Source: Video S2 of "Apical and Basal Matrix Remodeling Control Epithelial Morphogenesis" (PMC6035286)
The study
The authors examine how the Drosophila wing, leg and haltere epithelia take shape in the first hours after puparium formation (APF), using live and fixed imaging of cell junctions, extracellular matrix and Myosin-II, with genetic and drug treatments.

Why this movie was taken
It is a close-up of a small group of epithelial cells in a wing disc expressing E-cadherin-GFP, with no drug treatment or other genetic change mentioned. E-cadherin-GFP marks the apical cell outlines; the signal appears dark on a light background. The view is an apical section, in a single panel. Wing discs were dissected and cultured ex vivo. Filming began at 4 h 30 min APF. The methods give one stack every 5 min, and the printed clock runs from 00:00 to 00:30, read as hours:minutes, over 7 frames. Scale bar 5 µm. The directions of the wing axes in the frame are not stated.

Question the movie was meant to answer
What do individual cells and their contacts with neighbouring cells do, if anything, over this half hour of wing development?

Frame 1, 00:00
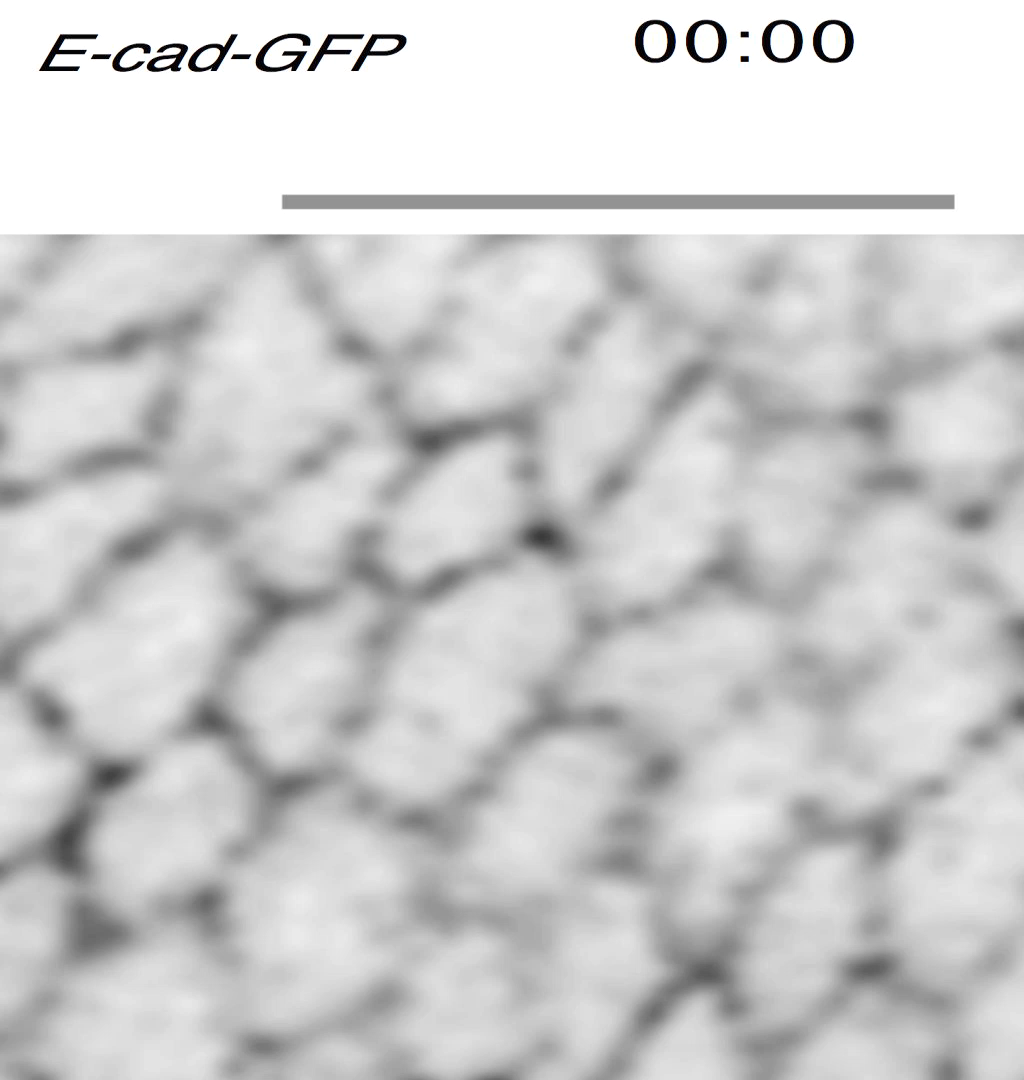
This is the wing epithelium just after eversion, a single sheet of tall, tightly packed cells joined near their apices by belts of E-cadherin. E-cadherin binds its counterpart on the neighbouring cell and, through catenins, couples to cortical actin and Myosin-II, so each contact both holds cells together and carries tension. Contacts can shorten, lengthen or be replaced as E-cadherin turns over and myosin pulls. In other epithelia, when such exchanges share a direction, the tissue narrows and elongates. At this stage the wing is also known to remodel its extracellular matrix and later to flatten its columnar cells, so tissue shape could change through neighbour exchange, cell shape change, or both. Following E-cadherin-GFP outlines lets us tell these apart.

At the start the sheet is continuous, with apices about 1–1.5 µm wide and 2–3 µm long, as expected of crowded columnar cells. Many are elongated along a roughly common, steep oblique axis, which suggests anisotropic stress, though one frame cannot show its source. E-cadherin is uneven, concentrated at some vertices and short contacts and faint along others; the faint ones may be weaker junctions or dip out of the section. Near the centre four cells meet at one E-cadherin-rich vertex, a topology a neighbour exchange passes through, but its history and its next step are still unknown.

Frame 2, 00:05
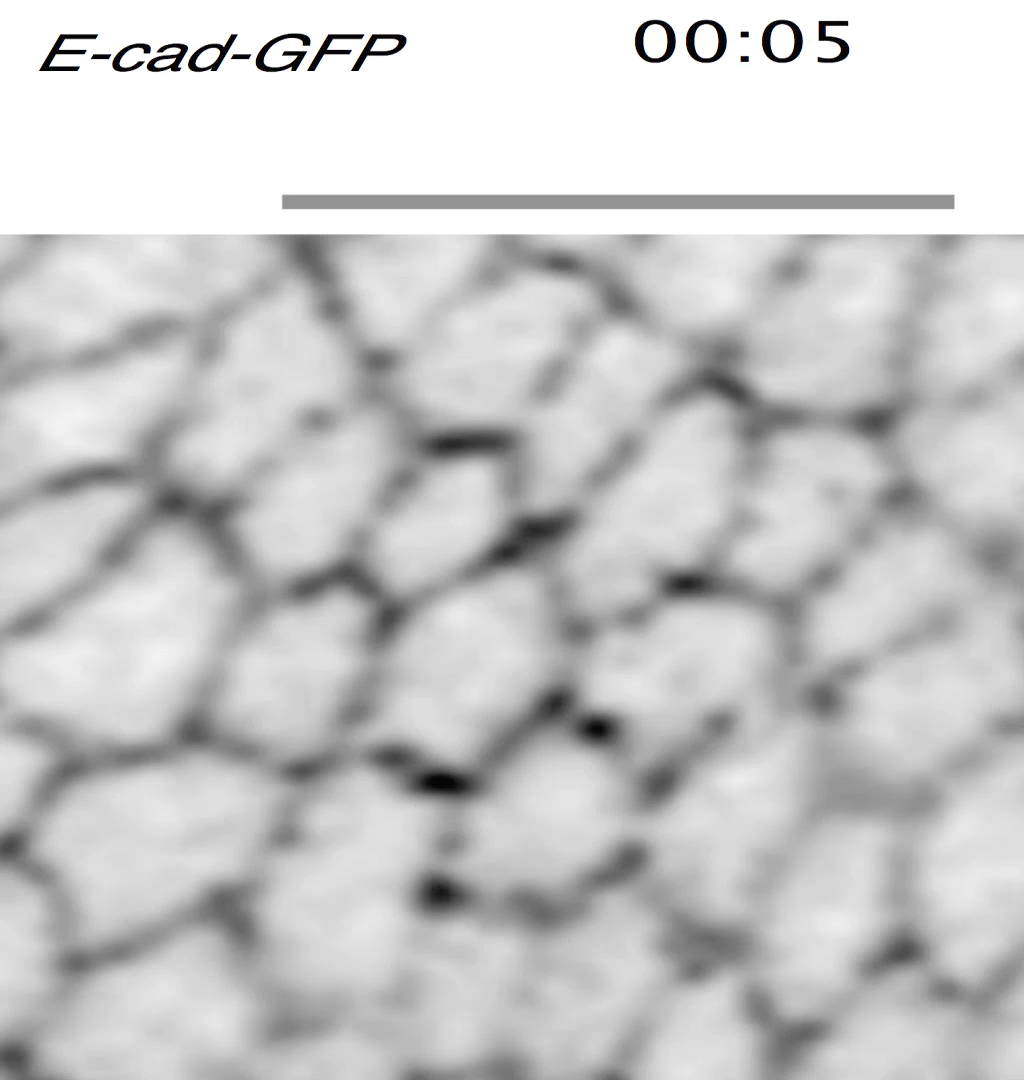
The cells are adjusting their apices and contacts while keeping most of the same neighbours, so early remodelling looks more like deformation within a cohesive sheet than wholesale rearrangement. In the lower left, a previously compact, rounded cell has broadened from about 1.1 to 1.6 µm, while its contacts with the two cells above it have hardly changed length, near 1 µm each. The gain is therefore mainly away from those neighbours. Its apex may be relaxing or being pulled by cells on its other sides, although a slight change in section depth could add to the apparent growth.

Near the centre, the compact E-cadherin spot where about four cells meet has become a short oblique band. This could be a four-way vertex resolving into a new junction, which would be the second half of a neighbour exchange, but it needs to persist. E-cadherin is also more concentrated at several contacts and vertices around the cell just below centre, probably through clustering or junction compaction. Several outlines that were faint on the right are now continuous, so they were probably out of section rather than weak.

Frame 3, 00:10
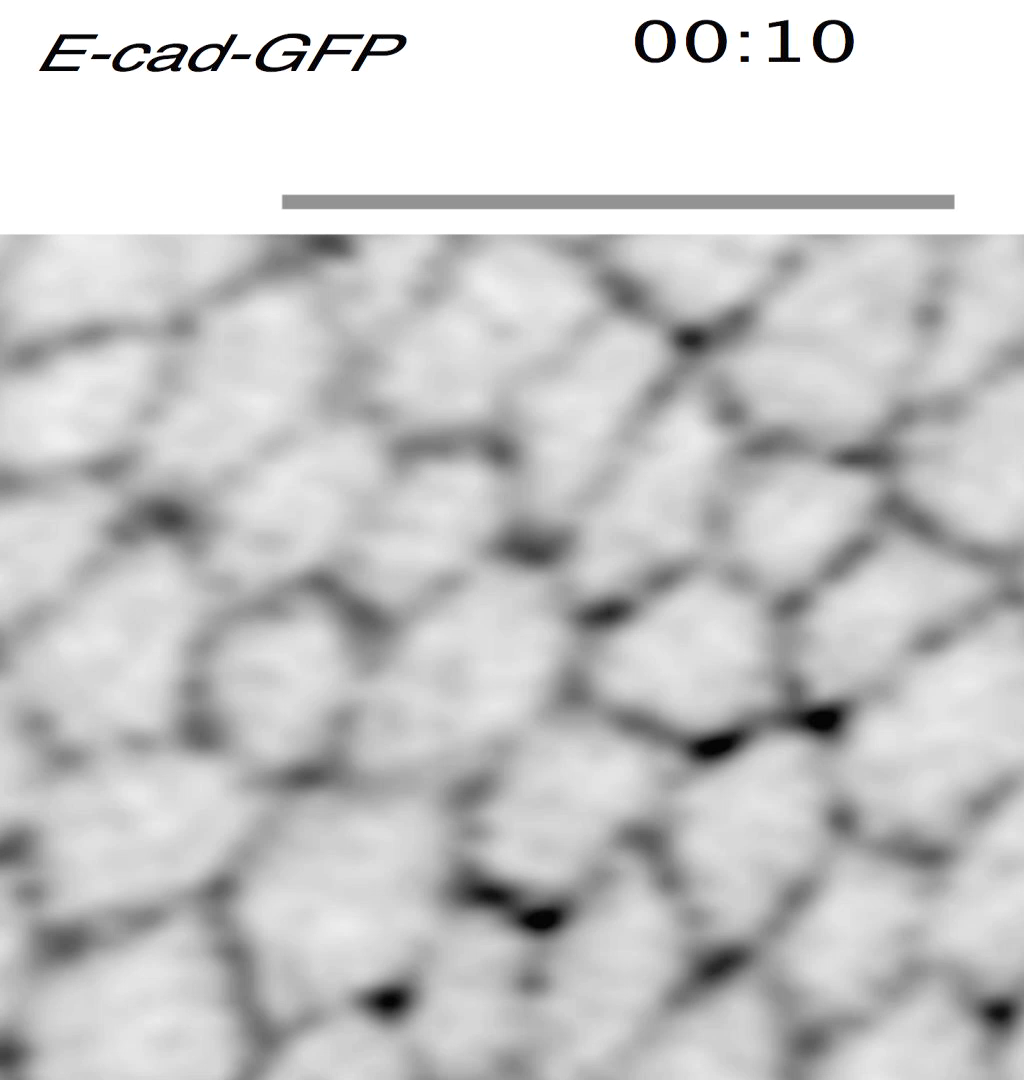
The cells are re-proportioning their contacts more than swapping neighbours. Just below centre, the same cells still surround the same apex, but its contact with the cell above it on the right now runs as a clear boundary, and its contact with the cell to its right seems longer, from roughly 0.9 to 1.1 µm. Junctions probably yield here through local tension and E-cadherin turnover while adhesion holds.

E-cadherin has faded along this cell's upper-left side and become concentrated along its lower edge and at the vertex above its right neighbour. This could be clustering or junction compaction, but outlines fade across the upper left as those on the right sharpen, so a shift in section may contribute.

The short oblique band I suggested was a new junction has contracted back into a compact patch, with the cells above and below it meeting over less than about 0.2 µm, so the four-way vertex is unresolved. Nearer the top, four cells now clearly converge on one E-cadherin-rich vertex, a possible intermediate whose outcome is open.

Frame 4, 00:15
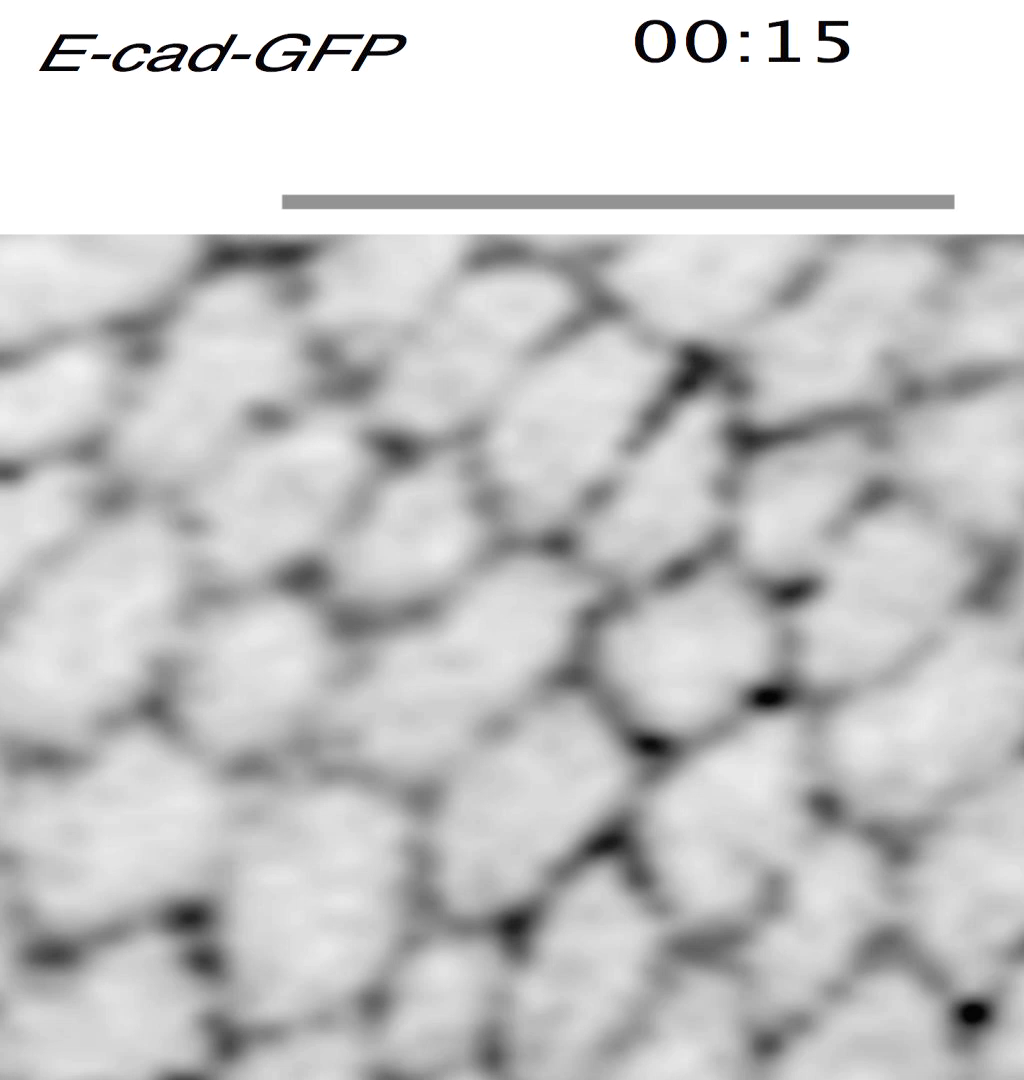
Two cells near the centre have probably gained a contact. The E-cadherin patch where four cells met now spans a short boundary, about 0.4 µm long and marked by E-cadherin along it, between the cell above and the large cell below, and the cells on either side have moved apart from about 1.7 to 2.0 µm between centres. This is how a four-way vertex resolves, although one frame cannot show that the contact will last. In the fly embryo, actomyosin contraction in the cells beside such a vertex drives assembly of the new junction (PMC4775222); no myosin is visible here.

Elsewhere the cells mainly change shape. The cell just below centre, whose right-hand contact I followed, has stretched along the oblique axis many neighbours share, while that contact holds at about 1.1 µm, so its lengthening has paused. The compact cell above its right side, which I will call the central cell, keeps its neighbours.

The two dense E-cadherin clusters along the stretched cell's lower edge have given way to a weaker, narrower accumulation, while its boundary with the cell to its lower right has become stronger and continuous. My compaction reading there is weakened: clustering appears transient, though a change of section could contribute.

The candidate four-way vertex near the top remains E-cadherin-rich, now with signal extending along the contact below it, but has not resolved.

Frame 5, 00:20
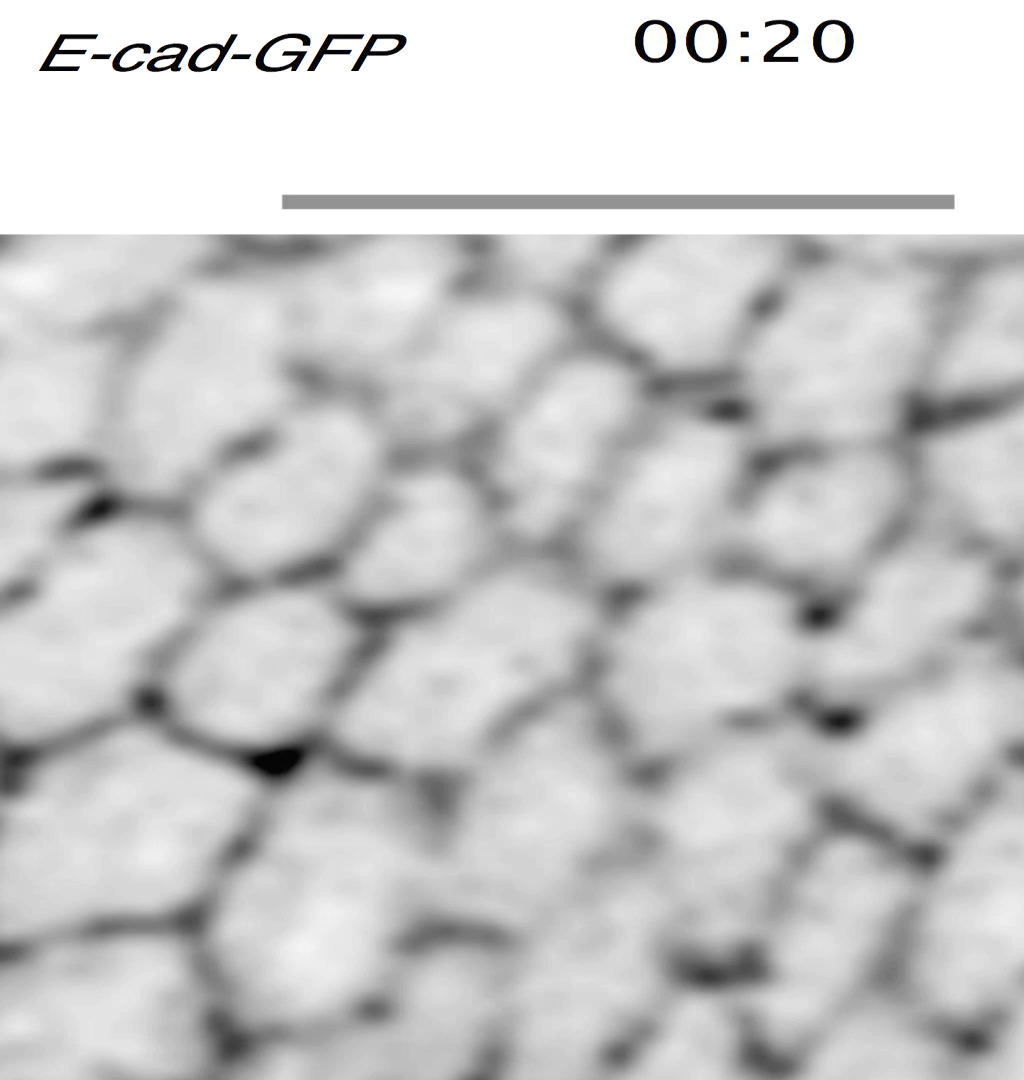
Two cells near the top have probably gained a contact. The E-cadherin-rich vertex where four cells converged now appears as a short boundary, roughly 0.5 µm long, between the cell above and the cell below, separating the cells on either side. This is how a four-way junction resolves, with new adhesion assembling along the joining membranes. The boundary still looks partly doubled beside a dense cluster, so only persistence would confirm an exchange.

The contact gained near the centre is holding. Its E-cadherin signal is more diffuse, but the upper and lower cells still meet over about 0.4 µm and the cells on either side remain about 1.9 µm apart between centres, so the four cells have not fallen back to a shared vertex.

Just below the top contact, the small right-hand cell has rounded and broadened, and its contact with the central cell appears longer. The central cell has also widened slightly, so local stresses are probably being shared through cell shape as well as contact remodelling.

E-cadherin has gathered densely at a vertex in the left-hand cells while the clusters beneath the central cell have faded. Boundaries fade broadly below the central cell, so a section shift may explain much of this.

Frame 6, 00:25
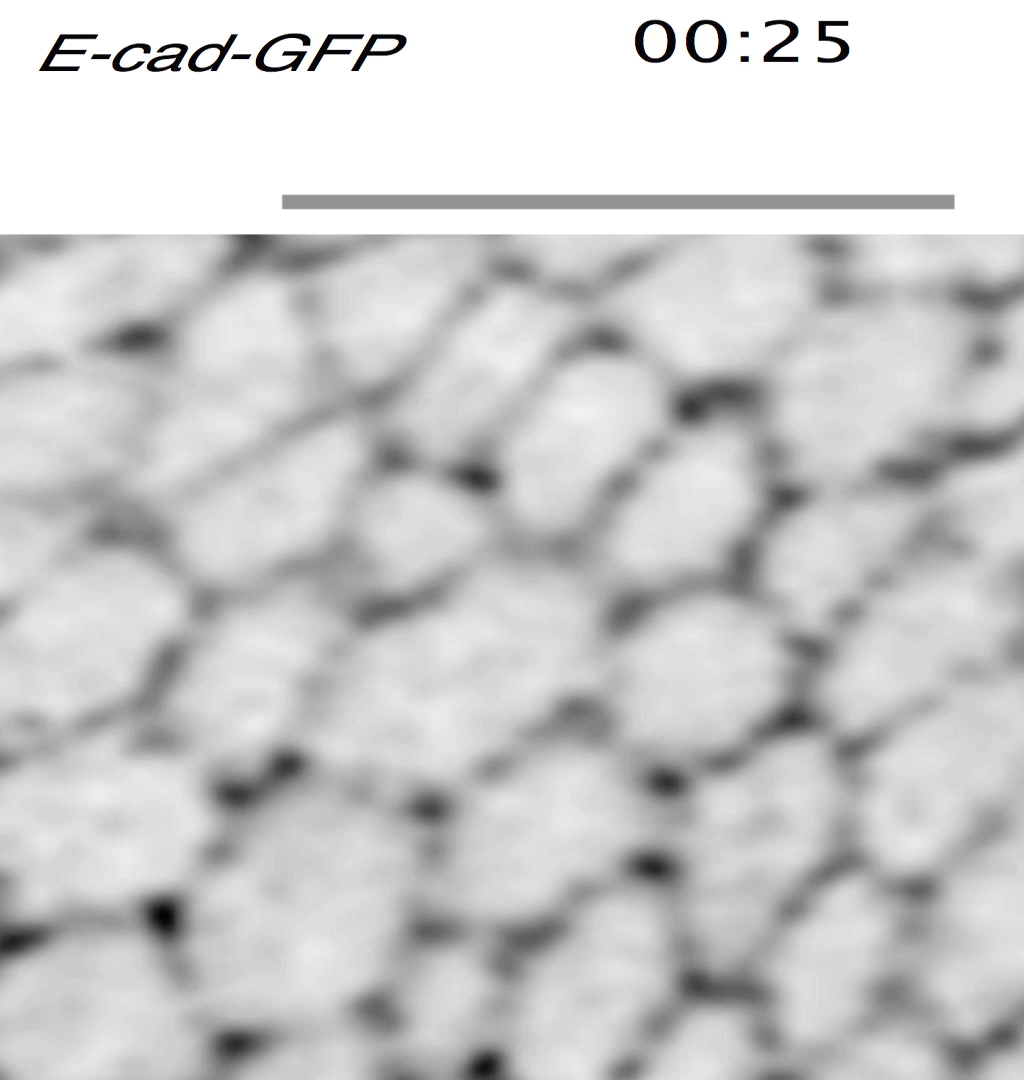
The contact gained near the top is holding, which makes a neighbour exchange more convincing. The cells above and below it remain joined by an E-cadherin-rich boundary about 0.4 µm long, now a single band rather than partly doubled, so adhesion has probably consolidated along the new interface. It has not lengthened. The contact gained near the centre also persists for a third frame at about 0.4 µm, still with diffuse E-cadherin, while the cells on either side drift slightly farther apart, to about 2.0 µm. The large cell below it has broadened markedly, its apex growing by about a third, so that cell is changing shape while its new contact stays short.

The central cell has shrunk slightly and keeps its neighbours. The small cell to its upper right, which I described as broadening, now tapers to a wedge, and their contact has turned steeper without shortening, so the shape of that cell fluctuates while the junction is kept.

The dense vertex among the left-hand cells has separated into two E-cadherin foci along a short contact, about 0.5 µm long. The two cells it joins were already touching there, so this is more likely an existing junction lengthening again, or clustered E-cadherin redistributing, than a new one. Some outlines below the centre have sharpened at once, so focus explains part of the gain.

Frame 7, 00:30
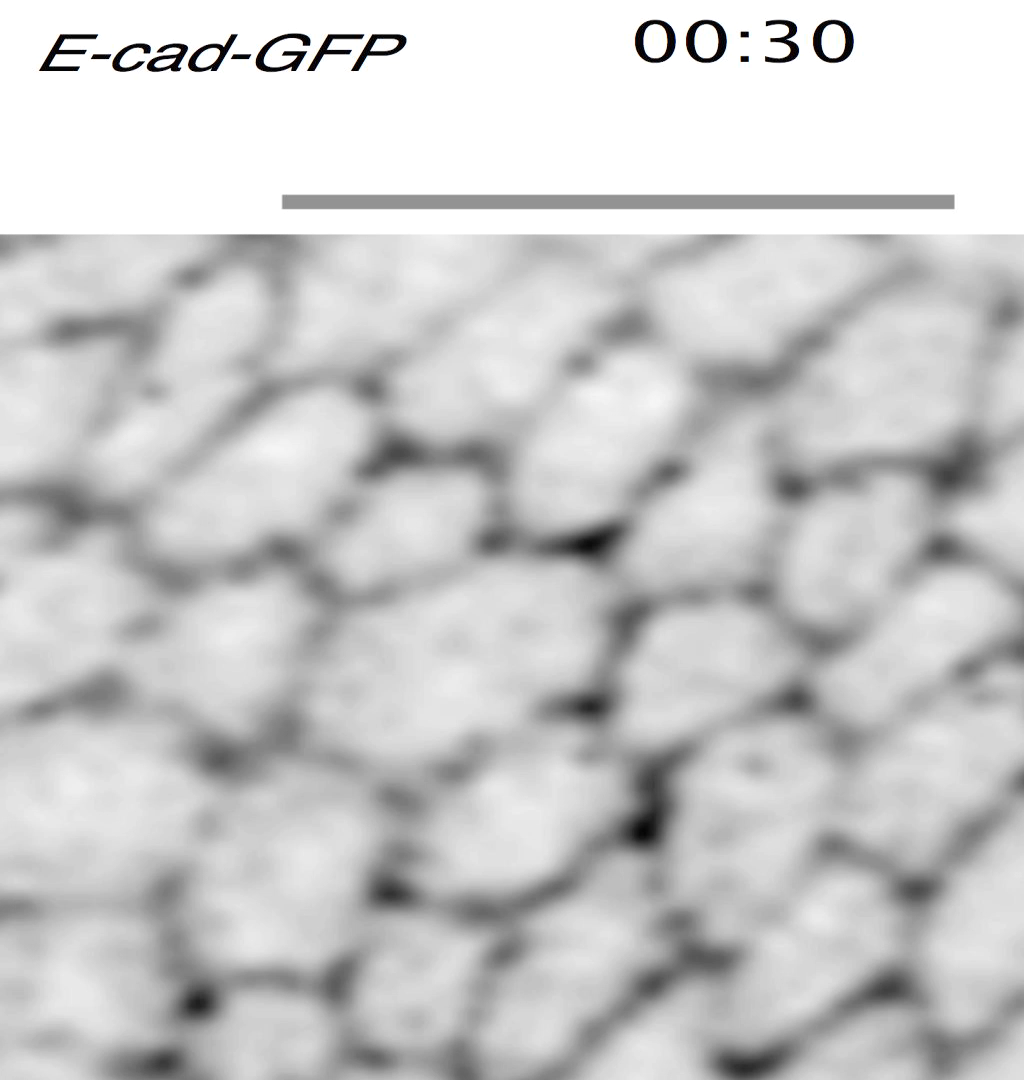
The cells end the half hour still in one continuous sheet, and the exchange near the centre is now clear. The contact between the upper cell and the large cell below has nearly doubled, from about 0.4 to 0.8 µm, with dense E-cadherin along it, and the cells it separates have moved from about 2.0 to 2.3 µm apart between centres. A four-way vertex at the start has thus resolved into a growing junction. Growth came in steps with pauses, although a section shift may have blurred it in between. Near the top, the gained contact persists for a third frame, but E-cadherin there has weakened and the lower cell tapers toward it, so it is being kept rather than extended.

Below the central cell, two separate E-cadherin foci have drawn together, from about 0.9 to 0.6 µm apart, into one dense band along the contact between two lower cells. That junction is probably shortening, perhaps under myosin tension, but one interval cannot show whether it will collapse.

The central cell has become smaller again, while its upper-right neighbour has filled out, so apices fluctuate within minutes. Tissue-level elongation cannot be judged from so few cells without known axes.

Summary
The wing epithelium stays one cohesive sheet while its cells rebuild individual contacts. E-cadherin holds neighbours together and is known from other work to link contacts to actomyosin, so junctions can change length without the sheet opening.

The clearest event is a neighbour exchange near the centre. At 00:00 four cells met at one E-cadherin-rich vertex. The cells above and below it share a contact of about 0.4 µm from 00:15 to 00:25 and 0.8 µm at 00:30, while the cells on either side move apart, from about 1.6 to 2.3 µm between centres. E-cadherin blurred at 00:20–00:25, but the cells did not rejoin.

Near the top, another four-way vertex (00:10–00:15) resolves into a contact of about 0.4–0.5 µm that lasts from 00:20 to 00:30. Below the central cell, a contact shortens from about 1.1 µm (00:15) to 0.6 µm (00:30), unevenly. Apices also change shape within minutes. No division or extrusion is visible. Lengths allow for the picture being stretched about 1.4-fold along the scale bar.

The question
Largely answered. The cells change shape, and a few change neighbours, while most contacts persist. Two four-way vertices resolve into new contacts by neighbour exchange: the central one (00:00, 00:15, 00:30) and the one near the top (00:10, 00:20, 00:30). One contact below the central cell is shortening (00:15, 00:30), as expected early in an exchange, but does not collapse.

The movie shows mainly the second half of an exchange. The central group began at the vertex stage; near the top, a short contact between the side cells may have closed before 00:10, but outlines there were faint. Section shifts limit certainty. Without wing axes or myosin, the movie cannot place the exchanges relative to wing elongation or show what drives them.

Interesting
1. The two gained contacts run within about 25° of each other, and the shortening contact runs steeply across them. Over the half hour, eleven tracked cells spread by about 20% roughly along the new contacts and draw together by about 8% across them, while the average apex becomes less elongated (length to width about 2.0 to 1.7). Exchange and shape change may thus produce local convergent extension. Rearrangements are also the main contributor to earlier wing-pouch eversion (PMC11637009). Confidence is moderate for the local strain, low for its cause. Test: track junction angles across many wings with known axes, alongside Myosin-II imaging and junction ablation.

2. The large cell below the central new contact broadens from about 1.4 to 1.8 µm and its apex grows by about 30%, mostly at 00:20–00:25, just before that contact lengthens. In the fly embryo, new contacts tend to lengthen as the cells sharing them expand (PMC4775222), so shape change and exchange may be coupled. Confidence is moderate for broadening, low for coupling. Test: segment full cell volumes every few seconds, with and without blocking myosin activity.

3. Dense E-cadherin foci appear and fade within 5–10 minutes, as beneath the stretched cell at 00:10–00:15. In the fly embryo, vertex E-cadherin cycles with cell area (PMC6037471), and the foci could reflect such clustering or endocytic turnover. Confidence is low because section changes could produce this. Test: faster imaging of complete stacks, photobleaching recovery and blocking dynamin.

